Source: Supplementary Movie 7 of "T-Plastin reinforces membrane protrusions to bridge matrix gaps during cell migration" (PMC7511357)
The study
The authors print ladder patterns of fibronectin stripes (2 µm x 20 µm) separated by non-adhesive PLL-PEG gaps of set width, add human umbilical vein endothelial cells (HUVEC, hTERT-immortalised) in suspension, and film them on the pattern. They ask what the actin-bundling protein T-Plastin does in this process.

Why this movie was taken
It is the T-Plastin knockout (CRISPR/Cas9) example on 8 µm gaps, to be compared with wild-type cells on the same pattern and with knockout cells on 4 µm gaps. Which knockout clone was filmed is not stated. Yellow is F-tractin-mCitrine, a reporter of F-actin in the cell; magenta is fluorescently labelled fibronectin; the dark spaces between stripes are non-adhesive. Single panel, one image every 30 s, 266 frames; the printed clock (min:s) runs from 00:00 to 132:30. Scale bar 10 µm.

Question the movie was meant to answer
How does a cell without T-Plastin behave over time on adhesive stripes separated by 8 µm gaps, and what kinds of protrusion, if any, does it make?

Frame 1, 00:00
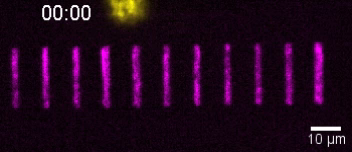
An endothelial cell lacking T-Plastin is about to meet a ladder of fibronectin stripes, each 2 µm wide and one period (about 10 µm) from the next, so every step means spanning 8 µm with nothing to grip. Endothelial cells hold fibronectin through integrins, which link to actin through adaptors such as talin. Arp2/3-driven branched actin normally pushes a lamellipodium forward, and new adhesions anchor it. Over PLL-PEG no adhesions can form, so the protrusion must bear membrane tension and actin's rearward flow until it touches the next stripe. T-Plastin crosslinks actin filaments and could plausibly stiffen such an unsupported network; the knockout tests whether the cell can cross without it, or falls back on other protrusions such as filopodia or blebs.

At present the cell has not engaged the pattern. Its F-tractin signal forms a compact, blurred, patchy mass lying just beyond the stripe ends and partly outside the field, with no lamella or filopodia resolved. This fits a rounded cell still in suspension, probably above the focal plane, although the blur would also hide fine protrusions. All eleven stripes are free of F-tractin signal, so any later spreading can be followed from first contact.

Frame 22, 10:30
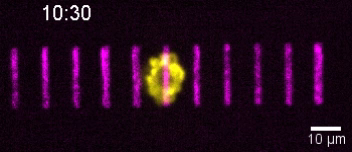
The knockout cell has come to rest on the central stripe and begun to engage it, without bridging to either neighbour. It arrived while still round and blurred, and from about 04:00 to 09:00 it hovered over this stripe, shifting by one to several micrometres between images, which suggests passive drift and settling, not crawling. From about 09:30 it stays put, probably because integrins have bound. F-tractin then becomes sharper and brighter, and by 10:30 the cell has lengthened along the stripe from roughly 12 to 17 µm while staying about 12 µm wide. Spreading therefore follows the ligand, and the overhang across the gaps is largely the width of the rounded body.

Short, rounded F-actin-rich lobes now stud its margin, with isolated knobs seen earlier. They look like blebs, pressure-driven bulges that rebuild a cortex, though small ruffles remain possible. The dim centre inside the F-tractin ring probably reflects optical sectioning through the cortex, so brightening alone cannot prove new actin assembly.

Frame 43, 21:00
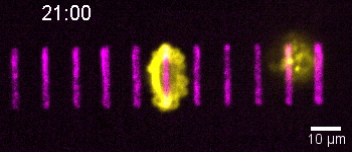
The knockout cell spreads quickly along its one adhesive track, then stalls: it takes up nearly all the available ligand without bridging either gap. It lengthens from about 17 µm to cover the whole 20 µm stripe by about 12:30, reaches about 23 µm, and then stays near that length. Its width remains about 12–14 µm, apart from transient lobes. F-tractin is strong where the cell meets both stripe ends, probably where adhesions anchor actin, although adhesions are not labelled.

Over the gaps, rounded F-actin-positive lobes appear and vanish mostly within 30–60 s. One comes within about 1 µm of a neighbouring stripe at 15:00, and another reaches the edge of the opposite stripe at 16:00 but is gone by 16:30, so reach alone did not secure a foothold. It may have retracted before integrins engaged, or passed above the surface. This turnover strengthens the bleb reading: contractile pressure probably inflates them and cortical actin pulls them back. By 21:00 dim lobes dominate one flank and a smoother F-actin band the other.

A second, blurred cell drifts in after 17:30, apparently not yet spread.

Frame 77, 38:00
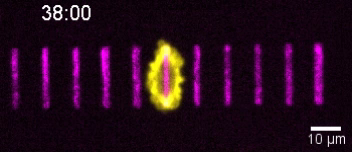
The knockout cell holds its single stripe in a dynamic stalemate: its cortex keeps remodelling, but it gains no new adhesive ground. It stays about 23–24 µm long and narrows slightly, from about 13.5 to 12 µm, settling into a lens shape tapered at the stripe ends, as expected if contractile cortex is slung between end anchorages. The most active flank switches within 30 s: dim lobes crowd one side at 32:00 and the opposite side at 32:30, where they come within about 1 µm of the neighbouring fibronectin, then withdraw by 33:00. Such local, reversible bulging favours blebs, with no sustained lamellipodium. A single thin spike, perhaps a filopodium, points past one stripe tip at 30:00 but is absent 30 s before and after, so such protrusions are rare and short-lived here.

The second cell lingers over another stripe, lobed but never elongating along it, then leaves abruptly between 29:30 and 32:30 and is gone by 35:00, probably carried off with few or no firm adhesions. Its lobes suggest that bulging does not require spreading; similar blebbing is common in freshly suspended cells, so it cannot be attributed to T-Plastin loss without the wild-type comparison.

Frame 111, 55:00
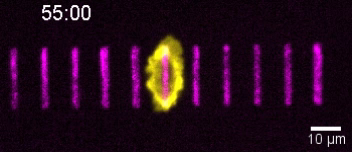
The knockout cell remains confined to its one stripe, and its cortex keeps bulging without gaining ground. Its width stays near 12–13 µm, and neither neighbouring stripe is touched; the closest lobes stop about 1 µm short, around 47:30 and 50:30. F-tractin stays bright at both stripe ends, so the presumed anchorages hold while the free edge changes.

Some bulges are now larger and smoother. A small curved knob caps one tip at 46:30, a dim lobe lies beyond the opposite tip at 49:30, and another swells beside that tip at 52:00. From 54:00 the first tip carries a dim lobe, which by 55:00 is about 5–6 µm wide. It is evenly dim, with brighter F-actin along its base, as expected if membrane has inflated away from the cortex and has not yet rebuilt one. A thin lamellipodial sheet could also look dim, though no bright leading rim is visible. These lobes also point past the stripe ends, where there is no fibronectin, suggesting that they form where the cortex yields, not where ligand lies.

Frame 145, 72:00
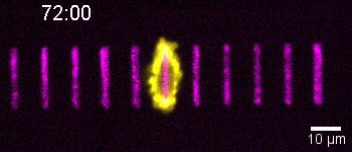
The knockout cell keeps cycling between bulging and retraction on its single stripe, and no protrusion becomes a bridge. The large dim lobe at one tip at 55:00 refills with F-actin from 55:30 and has retracted by 58:00, leaving a compact, F-actin-bright tip. Dim lobes then recur at the opposite tip through 63:30, and a flank lobe comes within about 1 µm of a neighbouring stripe at 62:30 but is gone by 63:00. From 66:30 dim lobes spread over a flank and the first tip, most widely around 68:30, then shrink to smaller, brighter knobs by 72:00. Each loss within 1–3 min follows returning F-actin, as expected of blebs, which are thought to retract when a new cortex forms inside them (PMC4632591); a persistent lamellipodium fits less well.

The cell narrows to about 11.5 µm by 60:30, widens to about 13.5 µm at 69:00, then shrinks to about 11 µm by 72:00 as F-tractin concentrates at the rim. Probably actomyosin tension rises and pulls the unsupported edge inward, while the presumed end anchorages hold. Without contact there is no fibronectin for integrins to bind, so each advance is lost.

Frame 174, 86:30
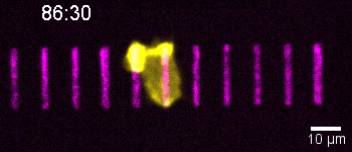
The knockout cell breaks its stalemate: at about 85:00 it reaches a neighbouring stripe, so loss of T-Plastin does not absolutely prevent an 8 µm crossing. Until 83:30 its cortex cycles through knobs and dim lobes as before; a smooth flank bulge comes within about 1 µm of that stripe at 81:30 but is gone by 82:00. Then the behaviour switches. By 84:30 the lobes have ceased, the outline is smooth, and F-actin has gathered at one stripe end, as if cortical blebbing has given way to a polarised front.

From this actin-rich end, not where the flank came closest, a dim, blunt protrusion about 4 µm wide covers the last 4–5 µm of the gap within 30 s and meets fibronectin at 85:00. Dense F-actin fills it by 85:30, and by 86:30 a pad covers nearly half the new stripe, joined to the old one by a band about 3 µm thick. This is too broad for a single filopodium. A small lamellipodium fits best given the polarised actin, though a bleb that then filled with actin is possible. The far tip dims only after contact, while the cell's total F-tractin signal rises, so F-actin is probably both redistributed and newly assembled, with integrin binding stabilising the front.

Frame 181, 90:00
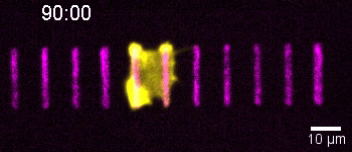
The knockout cell turns its foothold into full occupancy of the second stripe, showing that the gap was the barrier and that spreading along fibronectin still works well. An F-actin-rich front runs down the new stripe at roughly 3–4 µm/min, reaching its far end by 90:00. F-tractin fades along the middle of the stripe behind it, so the dense actin travels with the front and probably disassembles in its wake. This looks like Arp2/3-driven lamellipodial spreading fed by new integrin adhesions, though neither is labelled.

The dim body now fills the gap between the stripes. Its inward-curved free edges suggest tension between adhesive lines, and its overhang on the opposite side shrinks from about 5 to 3 µm.

That side now sends out narrow spikes. One from a corner reaches most of the way to the next stripe at 88:30 and is gone by 89:00; a fainter one spans most of the gap at 89:30 and touches the stripe by 90:00. It is probably a filopodium: repeated outward probing and a tip that advances toward the stripe argue against a tether left by an earlier contact. No spreading has followed there.

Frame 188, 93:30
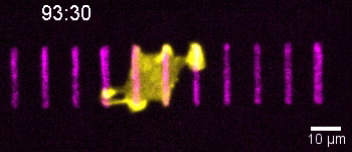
The knockout cell now crosses 8 µm gaps by sending out thin protrusions that gain a foothold and then widen, reaching a new stripe on each side. The thread seen at 90:00 thickens by 90:30, gathers F-actin where it meets fibronectin by 91:00, and becomes a pad covering about 8 µm of stripe by 93:30, joined to the body by a dim, narrow neck. From the diagonally opposite corner, a spike stops about 2 µm short of the next stripe at 92:00, reaches its edge as a dim wedge at 92:30, and by 93:00–93:30 is two strands feeding an F-actin-rich patch, perhaps the remains of a thin web that opened.

F-actin brightens at the new stripes only after contact, within about 30 s for the wedge and about 1 min for the thread, so integrin engagement probably triggers local, perhaps Arp2/3-driven, assembly. Meanwhile the dense front on the second stripe shrinks, as if actin is being redistributed.

In melanoma cells T-Plastin lies in the distal part of filopodia (PMC2910478). Here thin protrusions form and hold without it, so other bundlers, such as fascin, may support them.

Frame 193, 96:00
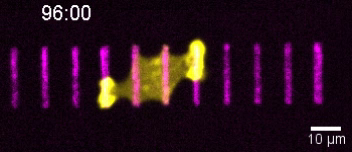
The knockout cell consolidates both new footholds and now spans four stripes, about 36 µm across, with its dense F-actin split between two opposing fronts. The two strands reaching one outer stripe become a continuous web between 94:00 and 94:30, while the opposite neck broadens from about 4 to 8 µm. Anchored thin protrusions have thus been backfilled into sheets, whose inward-curved edges suggest tension between adhesive lines.

By 96:00 the pads cover roughly 10 and 13 µm of fibronectin. The larger one lengthens at only 1–2 µm/min, slower than the earlier front on the second stripe. The last dense F-actin at that stripe's tip vanishes between 94:00 and 94:30, which fits fronts competing for a limited pool of actin or its activators, though local disassembly alone could explain it.

Spikes and ruffles jut past the pads around 94:30–95:00, then withdraw without reaching another stripe. Advance still requires adhesion, and opposing fronts probably hold the cell in place.

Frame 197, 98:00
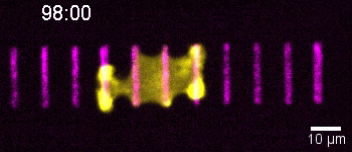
The knockout cell switches from bridging to filling: it spreads along its two outer stripes, and each dense F-actin pad splits into two fronts that move apart. The larger pad lengthens from about 13 to 18 µm, with its advancing front running at roughly 3 µm/min, faster than before. The opposite pad grows from about 10 to 16 µm. F-tractin fades mid-pad as both ends stay bright, repeating the pattern on the second stripe: dense actin probably assembles where new adhesions form and disassembles behind.

The web behind the larger pad fills downstream with its front, while the opposite neck stays only about 5 µm wide, its edges still concave, perhaps held by tension. A spike points inward from the smaller pad at 97:00, and a thin strand crosses the adjacent inner stripe's tip at 97:30; both vanish by 98:00. At the other inner stripe's tip, a dim lobe at 97:30 becomes a small F-actin-bright knob by 98:00, consistent with a bleb rebuilding its cortex, though a ruffle is possible. Neither outward gap is crossed.

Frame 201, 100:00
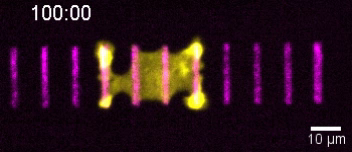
The knockout cell finishes claiming its four stripes: once a gap is bridged, it covers the fibronectin quickly, but the stripe ends and outer gaps stop it. On the outer stripe joined by the narrow neck, one front advances about 7 µm in 2 min, at 3–4 µm/min, and reaches the tip by 100:00. The dense F-actin at the opposite tip collapses within 30 s of 98:00 to a small rim. This again fits fronts competing for actin or its activators, though local disassembly after running out of ligand is equally plausible.

On the other outer stripe, the cell covers the last uncovered end by 98:30. F-actin then leaves mid-stripe but persists at both tips, bulging only 1–2 µm beyond the fibronectin. A probable filopodium juts about halfway across the outward gap at 99:30 and is gone by 100:00, so it gains no foothold.

The neck widens only slightly, leaving a deep concave notch: adhesive spreading outpaces backfilling of the unsupported web. The inner-stripe knob seen at 98:00 disappears within a minute, consistent with a transient bleb or ruffle.

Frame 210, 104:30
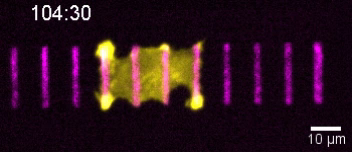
The knockout cell now backfills the bridge that had lagged behind. With no new fibronectin to claim on its four stripes, the narrow neck widens from about 6 to 13 µm, fastest around 102:00–103:00, mainly by its deeper notch filling in. Both edges stay concave, so the unsupported sheet probably advances as actin assembly outruns tension, without needing T-Plastin.

The far side weakens meanwhile: F-actin at one outer tip fades by 103:00 to a thin spike, and the web's notch beside the other pad retreats about 2 µm from 102:00. This fits a shift of limited actin or tension toward the filling side, though independent local changes are possible.

On the neck-side stripe, a tip that had dimmed brightens, fades and rebrightens by 104:30. Running out of ligand therefore doesn't permanently stop assembly. A spike into one outward gap at 101:00 is gone by 101:30. An F-actin patch inside the web peaks at 103:00, then disperses, perhaps a dorsal ruffle or a transient cortical actin cluster.

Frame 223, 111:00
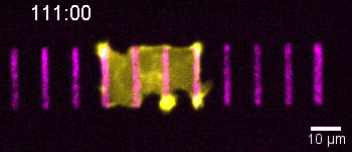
The knockout cell keeps its four stripes and fills in its bridges while dense F-actin moves between stripe tips. The once narrow neck widens from about 13 to 17 µm, and the far-side web's deep notch partly fills. The unsupported edge between the two inner stripes retreats about 2 µm, so edges over the gaps advance or yield independently.

On the neck-side stripe, one tip loses dense F-actin by 106:30 while the other swells, then spills into the adjoining sheet at 109:00. Patches there scatter by 110:00 and fade by 111:00, perhaps ruffles collapsing backward. As this tip shrinks, a cluster appears at the original stripe's tip around 109:00, reaching about 5 µm across. The timing supports competition for actin or its activators, but local regulation remains possible; renewed assembly here needs no new ligand.

At 110:00 a thin thread, probably a filopodium or tether, spans the gap between the new cluster and the neighbouring outer tip, but is gone by 111:00 without widening into a sheet. Contact therefore doesn't guarantee backfilling. A new spike at that outer tip still falls short of the next stripe.

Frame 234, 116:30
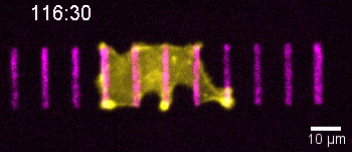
The knockout cell bridges a third outward gap and gains a foothold on a fifth stripe, repeating the thin-protrusion route. The spike at the outer tip gives way to a thin, probably filopodial thread that nearly or just touches the next stripe at 113:00. By 114:00 it is thicker, with a dim web at its base, and F-actin concentrates along its distal half by 114:30. A pad then forms, covering about 6 µm of fibronectin by 116:30, and the web widens into a triangle with concave, F-actin-rich edges, probably bundles under tension. Contact again precedes strong accumulation, supporting adhesion-triggered assembly.

Dense F-actin fades at the launching tip as the thread extends. At the stripe's other tip it swells by 112:00, then breaks into inward patches that shrink, perhaps collapsing ruffles. The inner-stripe cluster holds until 114:30, then shrinks to about 3 µm. These losses fit redistribution toward the new front, although the opposite outer stripe also switches its bright tip, so independent cycling remains possible.

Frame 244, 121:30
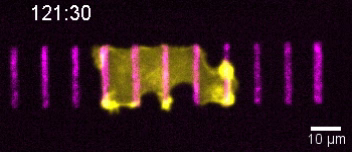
The knockout cell turns its newest foothold into an adhesive front on the fifth stripe and backfills the bridge behind it. Fibronectin coverage grows from about 6 to 15 µm, slowly until 119:00 and then at roughly 2–3 µm/min. The dense F-actin pad briefly opens in its middle at 119:00, rejoins, and by 121:30 has split into two ends with a dimmer middle, as on earlier stripes. The triangular web widens with the advancing front, its outer edge still concave, consistent with membrane under tension following new adhesions. An F-actin patch behind the pad at 120:30–121:30 is probably a ruffle moving inward.

The opposite outer tip swells at 117:30–118:00 while this pad also grows, and the inner-stripe cluster persists. This weakens the earlier idea of strict competition for a limited actin pool; semi-independent cycling fits better.

Dim lobes appear past the pad at 120:30 and the far outer stripe by 121:30, but stop about 4 µm short of the next stripes. They could be blebs or thin ruffles, and neither gains ground.

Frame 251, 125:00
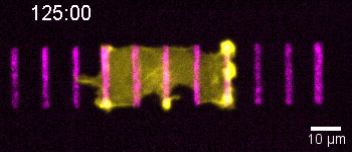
The knockout cell finishes claiming its fifth stripe and, on the opposite side, sends a thin protrusion across another 8 µm gap. On the fifth stripe, the dense F-actin front runs at about 3 µm/min between 122:00 and 123:00, reaching the last fibronectin by 124:00. The web's deep notch largely fills behind it, again consistent with adhesion leading and the unsupported sheet following. Part of the dense F-actin stays mid-stripe, bulging about 2 µm into the outward gap, so disassembly behind a front is not automatic. Smaller patches in the web fade by 124:30, probably collapsing ruffles.

On the far outer stripe, spikes at one tip withdraw and its dense F-actin shrinks. A very faint thread, probably a filopodium, leaves that stripe's mid-flank; a trace shows at 122:30, and by 123:00 it spans nearly the whole gap. F-tractin then builds along it more than tenfold, first at a small fan-shaped base at 123:30 and by 124:00 out to the next stripe, so actin fills in along a path the thread had already laid. By 125:00 it is thicker and broader-ended, but no F-actin-rich pad has formed, so a foothold remains unproven.

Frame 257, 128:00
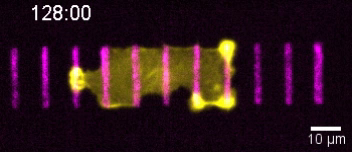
The knockout cell converts its latest probable filopodium into a foothold, so it now spans six stripes. By 125:30 the thread has a dim web at its base, and by 126:00 F-actin gathers at its contact with fibronectin. A compact pad follows at 126:30 and lengthens to about 8 µm by 128:00, its centre starting to dim. The web behind becomes a triangle with concave edges, and an F-actin-rich strand along one edge at 126:00–127:00 is probably a bundle under tension. The faint thread had already reached or nearly reached this stripe by 123:00, so strong accumulation lagged it by about 3 min. That is still consistent with adhesion triggering assembly, but a thin thread alone seems a weak trigger, perhaps because it carries little actin or few integrins until its base thickens.

Elsewhere, the inner-stripe cluster disperses by 126:30. From the fifth stripe's tip, F-actin extends along the free edge, reaching the neighbouring stripe's tip by 126:00, where a cluster grows between 127:00 and 128:00. This order suggests assembly spreading along a taut edge, though local activation is possible. The fifth stripe's outward bulges come and go within 1–2 min without crossing.

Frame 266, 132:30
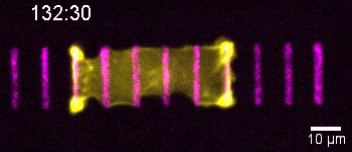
The knockout cell ends the movie by claiming its sixth stripe, again spreading along fibronectin ahead of the bridge behind it. The pad lengthens from about 8 to 13.5 µm by 130:00; one front reaches its tip by 131:00, the other by 132:00. F-actin then thins mid-stripe but stays dense at both tips. The neck widens from about 6 to 13 µm with its edges still concave, consistent with a sheet under tension. Small patches left in it are probably collapsing ruffles. A dim lobe bulges about 2–3 µm outward at 131:00 and is gone by 132:30.

The older inner-tip cluster fades by 132:00 while both fifth-stripe tips stay bright, favouring semi-independent cycling.

Overall, this cell blebbed on one stripe for about 75 min, then crossed five gaps in roughly 40 min: the first with a blunt protrusion about 4 µm wide, the other four beginning with thin ones. T-Plastin is thus not strictly required here, but one cell cannot show whether its loss caused the delay or this route.

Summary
Endothelial cells grip fibronectin through integrins, while actin pushes the membrane forward. Over PLL-PEG no adhesion can form, so a protrusion must support itself until it meets the next stripe. This T-Plastin knockout cell settled on one stripe by about 10:30 and lengthened along it to about 23 µm. It then stayed there for about 75 min, with rounded lobes, probably blebs, swelling and retracting at its cortex (72:00).

By 84:30 the lobes had ceased and F-actin had gathered at one stripe end. From there a blunt protrusion about 4 µm wide reached a second stripe at 85:00. From 90:00 to 93:30 thin, probably filopodial protrusions crossed a gap on each side, and by 96:00 the cell spanned four stripes. Similar threads won a fifth stripe by 116:30 and a sixth by 128:00.

Bridges shared a sequence: contact, F-actin accumulation, spreading along fibronectin at 1–4 µm/min, then backfilling of a concave web, presumably under tension. By 132:30 the cell covered six stripes, with dense F-actin at the outer corners.

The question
For this cell the behaviour is clear: a long confinement with bleb-like lobes that gained no ground (10:30–84:00; see 72:00), then five crossings of 8 µm gaps in about 40 min. The first used a blunt, probably lamellipodial protrusion (85:00–86:30), though a bleb that filled with actin is possible; four began with thin, probably filopodial protrusions that widened into sheets (90:00–93:30, 113:00–116:30, 122:30–128:00). T-Plastin is therefore not strictly required to cross 8 µm.

The paper's other example movies limit what its loss explains. A wild-type cell on 8 µm gaps also used thin spikes and necks, but contacted its first neighbour within about a minute of visibly engaging a stripe; it then covered about six stripes in 40 min, a pace like the knockout's after its first crossing. A wild-type cell on 10 µm gaps stayed on one stripe with bleb-like lobes for over 3 h, so confined blebbing is not specific to the knockout. A knockout cell on 4 µm gaps spread over several stripes within minutes. The remaining difference on 8 µm is the delay before the first crossing, and with one cell per condition it cannot be assigned to T-Plastin. Blebs and filopodia are identified by shape and turnover, not by markers.

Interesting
First, the switch preceded the foothold: blebbing stopped and F-actin polarised by 84:30, about 30 s before contact. A drop in cortical tension or a rise in actin assembly could end blebbing; in other cells blebs need a threshold tension, and more actin polymerisation favours lamellipodia (PMC3989058). The order is clear in this cell, its cause a guess. Test: time first and later crossings in many cells, image myosin II, and lower contractility mildly before the first crossing.

Second, F-actin concentrated only after contact, within about 30 s for the blunt and wedge-shaped protrusions but after about 1–3 min for the threads; pads then usually split into diverging fronts with a thinning middle. Adhesion probably triggers Arp2/3-driven assembly, faster where the contact is broad. I am confident in the sequence, moderately in the cause, and five contacts are few. Test: co-image paxillin and Arp2/3, add CK-666, or present stripes that integrins cannot bind.

Third, dense F-actin faded and returned at stripe tips even after all their fibronectin was covered. The tips sometimes alternated but also brightened together, suggesting semi-independent excitable assembly rather than strict competition. Confidence is low to moderate. Test: cross-correlate tip signals with a Rac reporter, and activate Rac optically at one tip.

